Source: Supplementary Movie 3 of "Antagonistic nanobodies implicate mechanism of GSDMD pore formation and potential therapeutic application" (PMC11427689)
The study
The authors raised nanobodies (small single-domain antibodies) against human gasdermin D (GSDMD), a protein that forms pores in the plasma membrane after inflammasome activation, and test what they do in human macrophages.

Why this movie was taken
It follows single cells given an inflammasome stimulus with a GSDMD nanobody in the medium. PMA-differentiated THP-1 cells were treated with MxiH, a bacterial needle protein that activates the NLRC4 inflammasome, with nanobody VHH GSDMD-1, a low concentration of fluorescent nanobody against ASC (VHH ASC-AF647), and propidium iodide (PI), which stains DNA when the membrane is compromised. The cells express C1C-tagBFP, a reporter recruited to ASC specks (assembled inflammasomes); cells with specks were recorded. Live confocal imaging; selected focal planes from Z stacks. Panels, left to right (colours inferred, not stated): C1C-tagBFP (green), VHH ASC-AF647 (cyan), PI (red), bright field with green and red overlaid. Clock 00:30 to 01:29, probably h:min after treatment; 16 frames. Scale bar 25 µm.

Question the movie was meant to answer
Does the labelled nanobody enter the cell, and if so when and where, and do cell shape and PI staining change over time?

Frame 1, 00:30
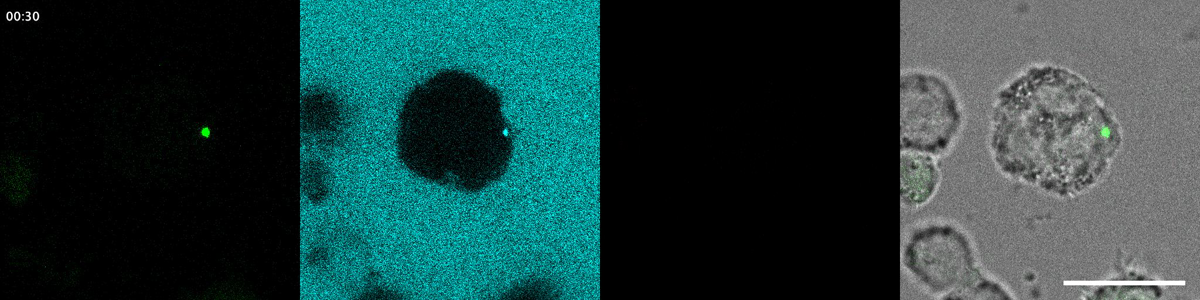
The cell is a THP-1 macrophage whose inflammasome has already assembled. In this pathway, the needle protein MxiH is sensed through NAIP–NLRC4, ASC polymerises into usually one speck, and caspase-1 activated there cleaves GSDMD. The freed N-terminal fragments insert into the plasma membrane and oligomerise into pores. Ions and small proteins pass through them, and the cell normally goes on to swell and rupture. VHH GSDMD-1 in the medium tests whether that sequence can be interrupted. VHH ASC, about 15 kDa, can reach the speck only if the membrane lets it in, while PI needs a permeable membrane and then brightens on nucleic acid.

C1C-tagBFP has gathered into a single compact speck near the cell's edge, with little reporter left in the cytosol. The cytosol still excludes VHH ASC, standing out dark against the labelled medium, yet a small VHH ASC spot sits exactly on the speck. So some nanobody has probably already entered, too little to fill the cytosol but concentrated by the dense ASC binding sites. Early or few GSDMD pores would explain this, though the frame does not show the route. PI is undetectable, and the cell is rounded, granular and intact, without an obvious ballooned membrane.

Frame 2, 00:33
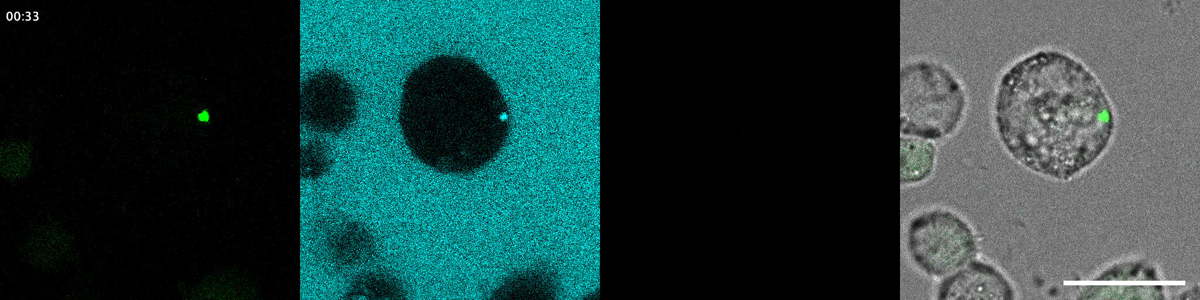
The macrophage is rounding up while its membrane still holds back bulk protein. In three minutes the notched, uneven outline has become a smooth, nearly circular one, and the medium-filled indentation at its lower edge has largely closed. The cell is no wider than before, so this looks more like a loss of surface folds and adhesion than overt swelling. Ion and water flux through a few GSDMD pores, or cortical tension as the cell lets go of the substrate, could each do this. Because focal planes were selected, part of the smoothing could be a different optical section.

VHH ASC still marks the C1C-tagBFP speck, which stays just beneath the membrane, and the spot's persistence supports real binding to ASC. The rest of the cytosol remains dark to the nanobody, and PI is still undetectable. Any entry is therefore still limited, and the plasma membrane has not ruptured.

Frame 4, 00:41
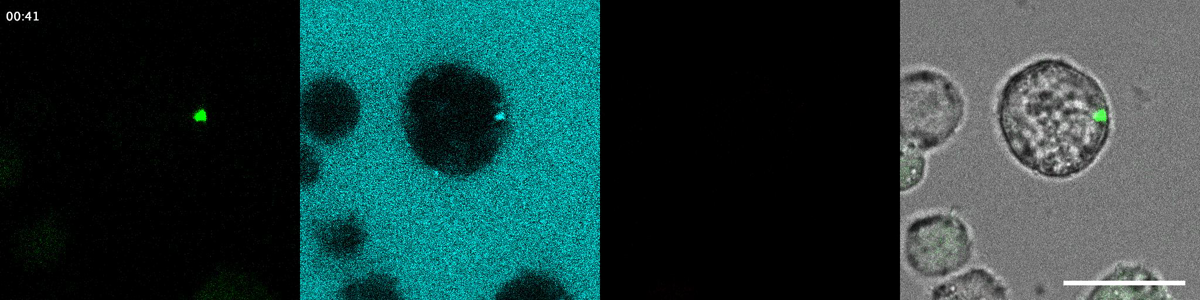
The macrophage is holding a standoff: its inflammasome persists, yet its plasma membrane still works as a barrier. VHH ASC stays on the C1C-tagBFP speck, and its spot looks slightly broader and less regular than eight minutes ago. Slow trickling of nanobody onto free ASC sites would do this, but the gain is small and the cell's edge has also blurred in this channel, so a shifted focal plane could explain it. The cytosol remains dark, so there is no bulk entry.

The last pointed corner of the outline is gone, and the cell is no wider than before, which continues the rounding without swelling. The coarser granules may also reflect focus.

PI is still undetectable although it is much smaller than a nanobody and should fit through a GSDMD pore. Probably few pores are open, or they open only briefly, with the speck a more sensitive sensor of leakage than PI. That would fit VHH GSDMD-1 limiting pore assembly, or membrane repair, but this cell alone cannot separate them.

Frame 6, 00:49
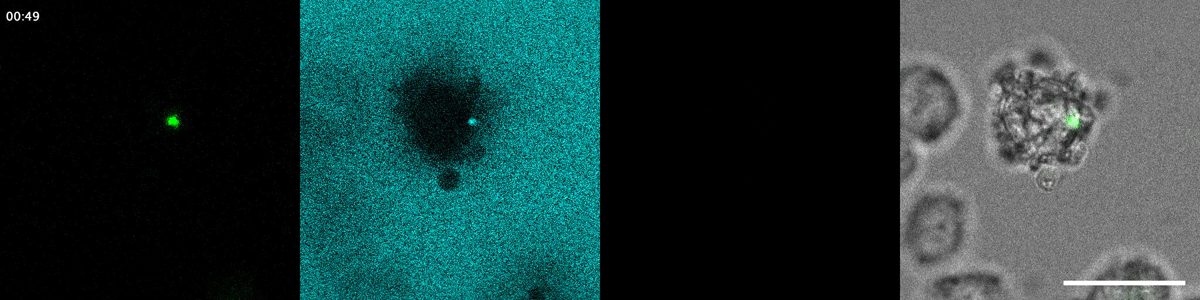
The macrophage has broken its standoff by blebbing and contracting, not by swelling and bursting. By 00:45 small blebs stud the rim around a smooth body noticeably narrower than before; by 00:49 they are fewer and larger, and the body is crumpled. Blebs form where actomyosin pressure pushes membrane off its cortex, and blebbing with shrinkage looks more like apoptosis than lytic pyroptosis. In GSDMD-deficient cells, inflammasomes can drive apoptosis through caspase-8 or caspase-1 and caspase-3, so VHH GSDMD-1 has probably diverted the cell the same way. Caspase activity is not shown, and shedding of damaged membrane could also contribute.

The plasma membrane still excludes bulk VHH ASC, even from a large bleb, and PI remains undetectable. VHH ASC stays on the C1C-tagBFP speck as a compact spot without clear gain, so the broadening at 00:41 was probably focus. Neighbours fading in the nanobody channel reflect a shifted optical plane, not nanobody entry.

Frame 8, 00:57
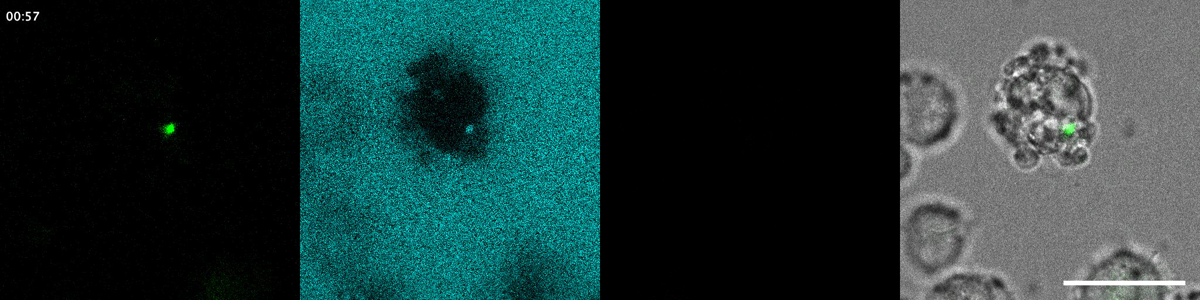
The macrophage is settling into a lobed, apoptosis-like form while its membrane continues to hold. The crumpled body has smoothed into a rounder core ringed by blebs. Two blebs on the side nearest the speck stay in place from 00:53 to 00:57, rather than visibly retracting. Bleb retraction normally requires a rebuilt actomyosin cortex, so persistence may mean the cortex is failing locally, although images four minutes apart would miss rapid cycles. The cell neither balloons nor clearly shrinks further.

The main cytosol and one of these blebs still exclude VHH ASC. The other bleb contrasts only weakly with the medium, so it has either begun leaking locally or lies partly outside the optical plane. VHH ASC still marks the C1C-tagBFP speck but is dimmer, arguing against rapid new entry; focus or bleaching could explain the loss. PI remains undetectable. At least twelve minutes of deformation, counted from the first blebs at 00:45, without bulk leakage fit GSDMD restraint by VHH GSDMD-1, but one cell does not prove it.

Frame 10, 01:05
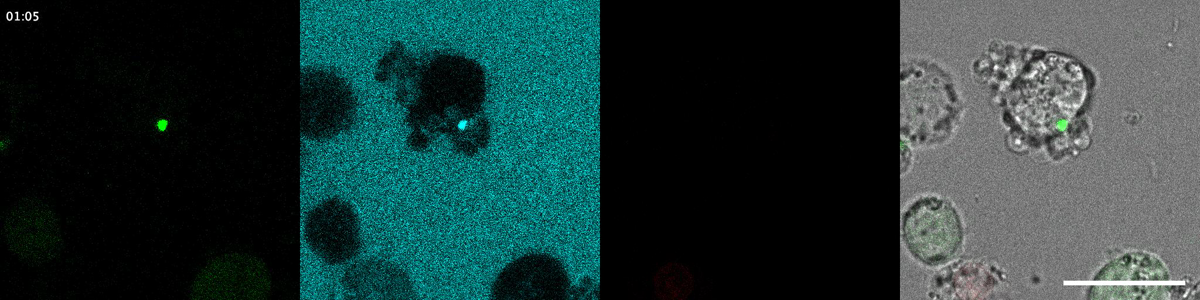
The macrophage is sorting itself into a smooth, round core with blebs clustered mainly on two sides. By 01:01 one cluster projects away from the body, and by 01:05 much of the remaining rim is clear. Uneven cortical contraction or adhesion could gather blebs this way; their detachment is not seen.

VHH ASC on the C1C-tagBFP speck brightens clearly by 01:05, saturating about three times the area it did at its brightest before blebbing. The reporter speck has kept its size since 00:57, so added nanobody entry probably explains more of the gain than sharper focus. Most of the core still excludes VHH ASC and PI is undetectable, whereas patches beside the speck and within the far bleb cluster show intermediate nanobody signal: local leakage, or medium in folds. Both larger blebs near the speck now look dark, so the suspected leaky bleb at 00:57 was probably a focus effect.

A neighbour provides a useful contrast: its nucleus is PI-positive at 01:01 and about twice as bright by 01:05, while VHH ASC inside it has reached only about half the medium level. It shows that this assay can report bulk permeability. A trace of PI over this cell at 00:41 suggests that its leak began earlier, hidden while it was out of focus. Other neighbours, now in focus, exclude nanobody.

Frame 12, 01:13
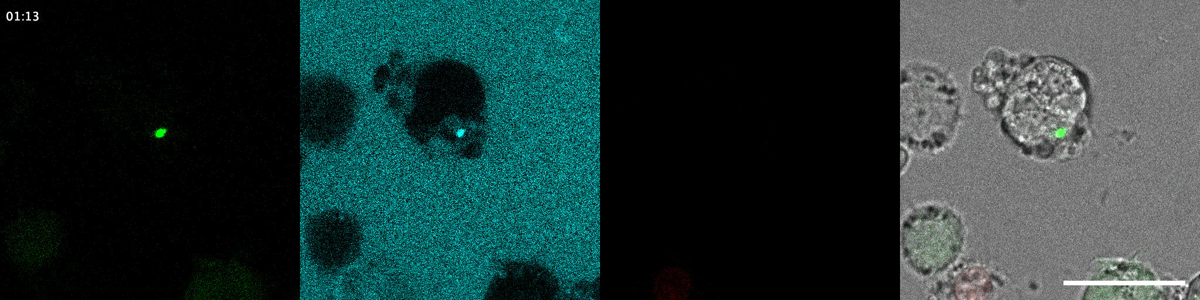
The macrophage keeps remodelling its blebs while its main body stays sealed. At 01:09 both large blebs flanking the speck are still present; by 01:13 the one farther from the speck no longer stands out and the core's rim there is broader and smoother. It was probably drawn back by a cortex that can still contract, although it may have moved out of plane or been shed. This weakens the earlier suggestion of local cortical failure.

The pocket beside the C1C-tagBFP speck keeps an intermediate VHH ASC level in all three time points, with a rounded boundary against the dark core. Such persistence suggests a real compartment, perhaps a leaky bleb, a vacuole or a medium-filled fold; open cytosol would let nanobody spread. The far cluster likewise mixes dark and partly filled blebs. VHH ASC on the speck stays bright without clear further gain, and PI remains undetectable.

The PI-positive neighbour now nearly matches the medium in nanobody signal, consistent with continued filling, though focus may contribute.

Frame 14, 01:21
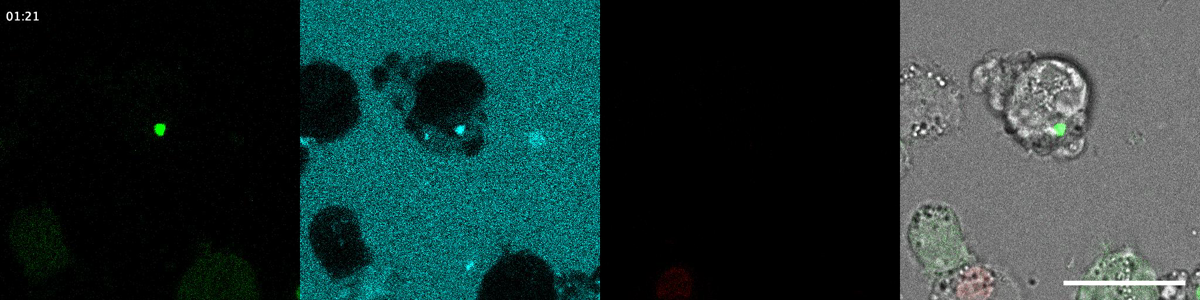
The macrophage still holds its main barrier 36 minutes after blebbing became visible: the round core excludes VHH ASC and PI remains undetectable. The partly filled zone beside the speck now reads as a broader crescent along that rim, while the bleb at its end stays dark. The pocket between speck and core has meanwhile darkened, from nearly half the medium level at 01:13 to about a third or less, so nanobody is not visibly building up there. Medium among folded blebs, or leaky blebs cut off from the main cytosol, both remain possible. A shifted focal plane, shown by neighbours becoming sharper and apparently wider, probably contributes.

VHH ASC marks a second, smaller spot in this crescent at 01:17 and 01:21, but C1C-tagBFP does not. It could be an ASC fragment lacking reporter. However, similar bright patches lie in the medium, and small partly labelled patches appear inside a PI-negative neighbour, so trapped aggregate or endocytosed nanobody is at least as likely. The C1C-tagBFP speck looks larger, without a convincing gain in VHH ASC, so focus explains this better than inflammasome growth.

That neighbour elongates by 01:21 while most of its cytosol excludes nanobody, so cells here can still change shape with an intact barrier. In the PI-positive neighbour VHH ASC has risen above the medium level since 01:17, so nanobody is being bound or retained there rather than only filling it.

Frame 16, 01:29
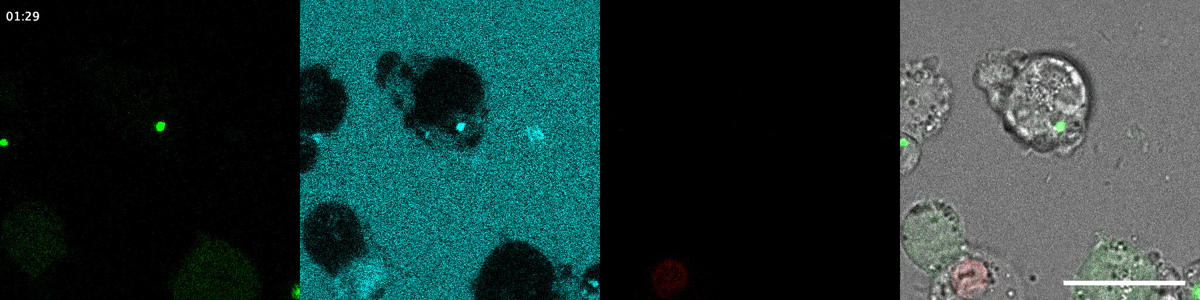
The macrophage ends the movie deformed but still sealed: after some 45 minutes of blebbing, its core holds VHH ASC below a tenth of the medium level and PI remains undetectable. Its far blebs gather into a more compact cluster, while the partly filled crescent persists without spreading inward. VHH ASC stays bright on the C1C-tagBFP speck, but the second spot dims, so it remains unassigned.

A small neighbour at the field's edge, apparently the one with diffuse C1C-tagBFP until 00:41, now has a compact speck and little diffuse reporter; concentrated signal first showed there at 01:05. Its inflammasome has therefore probably assembled during the movie. Its cytosol is dark to VHH ASC and only a faint peak, below the medium level, overlaps the speck, so labelling probably depends on nanobody entry rather than on speck formation alone. In the opposite corner, another speck-bearing cell has bright VHH ASC spots beside its speck rather than on it, so not every such spot marks C1C-tagBFP.

The PI-positive neighbour is about twice as bright in PI as at 01:05, and VHH ASC there locally reaches about 1.4 times the medium, supporting binding or retention inside, though not necessarily to ASC. The elongated neighbour has rounded again, so its change was reversible.

Overall, limited entry near the speck without lysis fits VHH GSDMD-1 restraining pores, with an apoptosis-like course probable but untested here.

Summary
The macrophage's inflammasome is already assembled at 00:30, as a single C1C-tagBFP speck. In this pathway, MxiH activates NAIP–NLRC4, ASC forms a speck, and caspase-1 cleaves GSDMD, whose fragments form pores that normally lead to swelling and rupture. Here VHH ASC marks the speck from the start while the cytosol excludes it, suggesting limited early entry concentrated by ASC binding sites. The cell rounds up from 00:33 to 00:41 without widening. It blebs at 00:45, crumples by 00:49, and by 01:05 settles into a smooth, smaller core with clustered blebs. VHH ASC on the speck brightens around 01:05 while the reporter speck keeps its size, so further entry is likely, with better focus contributing. A partly filled zone beside it persists to 01:29 without spreading. PI remains undetectable and the core never fills, so no lysis occurs. In the paper's control movie with an irrelevant nanobody, one cell forms a speck, fills with VHH ASC and turns PI-positive within about eight minutes of its speck still being unlabelled, and flattens without blebbing. VHH GSDMD-1 restraining pore formation would explain the difference, and caspase-driven apoptosis the blebbing, but neither mechanism is shown directly.

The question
Largely answered for this cell. VHH ASC probably enters: it overlaps the C1C-tagBFP speck at 00:30 and throughout, before any blebbing. Entry therefore likely began before the movie, so its onset is not captured. The speck is the only convincing site in the recorded cell; the zone beside it (01:05–01:29) could be leaky blebs or folded medium, and the second spot (from 01:17) trapped or endocytosed nanobody. Bulk entry into the core never occurs. Shape changes clearly, from rounding (00:33–00:41) to blebbing and contraction (00:45 onward). PI in this cell does not detectably change. A neighbour, by contrast, is PI-positive by 01:01, with a trace at 00:41, and fills with VHH ASC to above the medium level from 01:17. One cell and changing focal planes limit the answer; the control movie supports an effect of VHH GSDMD-1 but is also only a few cells.

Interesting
1. VHH ASC marks the speck without detectable PI. A few brief pores could admit enough nanobody for concentrated ASC sites to reveal, while PI stays below detection; GSDMD pores are about 21 nm wide and can open and close within tens of seconds to minutes (PMC8748731). VHH GSDMD-1 blocks pore formation in liposomes (PMC10692205), so it may enter through the first pores and stop later ones. Moderately sure: in the control, a speck in a still-intact cell is dark to VHH ASC until the cell leaks, and a neighbour here at 01:29 has only a faintly labelled speck. Test with an irrelevant labelled nanobody, GSDMD-knockout cells and full Z stacks.

2. The cell blebs and contracts rather than ballooning. Without GSDMD pores, caspase-1 can drive blebbing and apoptosis through Bid, caspase-9 and caspase-3 (PMC6505044), and caspase-8 at the speck may add to it. Apoptosis-like shape is fairly clear, its cause uncertain. Test with a caspase-3 reporter, annexin V, and caspase-3 or caspase-8 inhibitors, with and without VHH GSDMD-1.

3. Intermediate VHH ASC stays beside the speck without spreading inward, and the pocket nearest the core darkens after 01:13. Damaged membrane may be isolated in blebs, perhaps by ESCRT-III repair, protecting the core. Low confidence, since medium between folds looks similar. Test with a membrane dye, an inert fluorescent dextran and tagged CHMP4B in fast Z stacks.

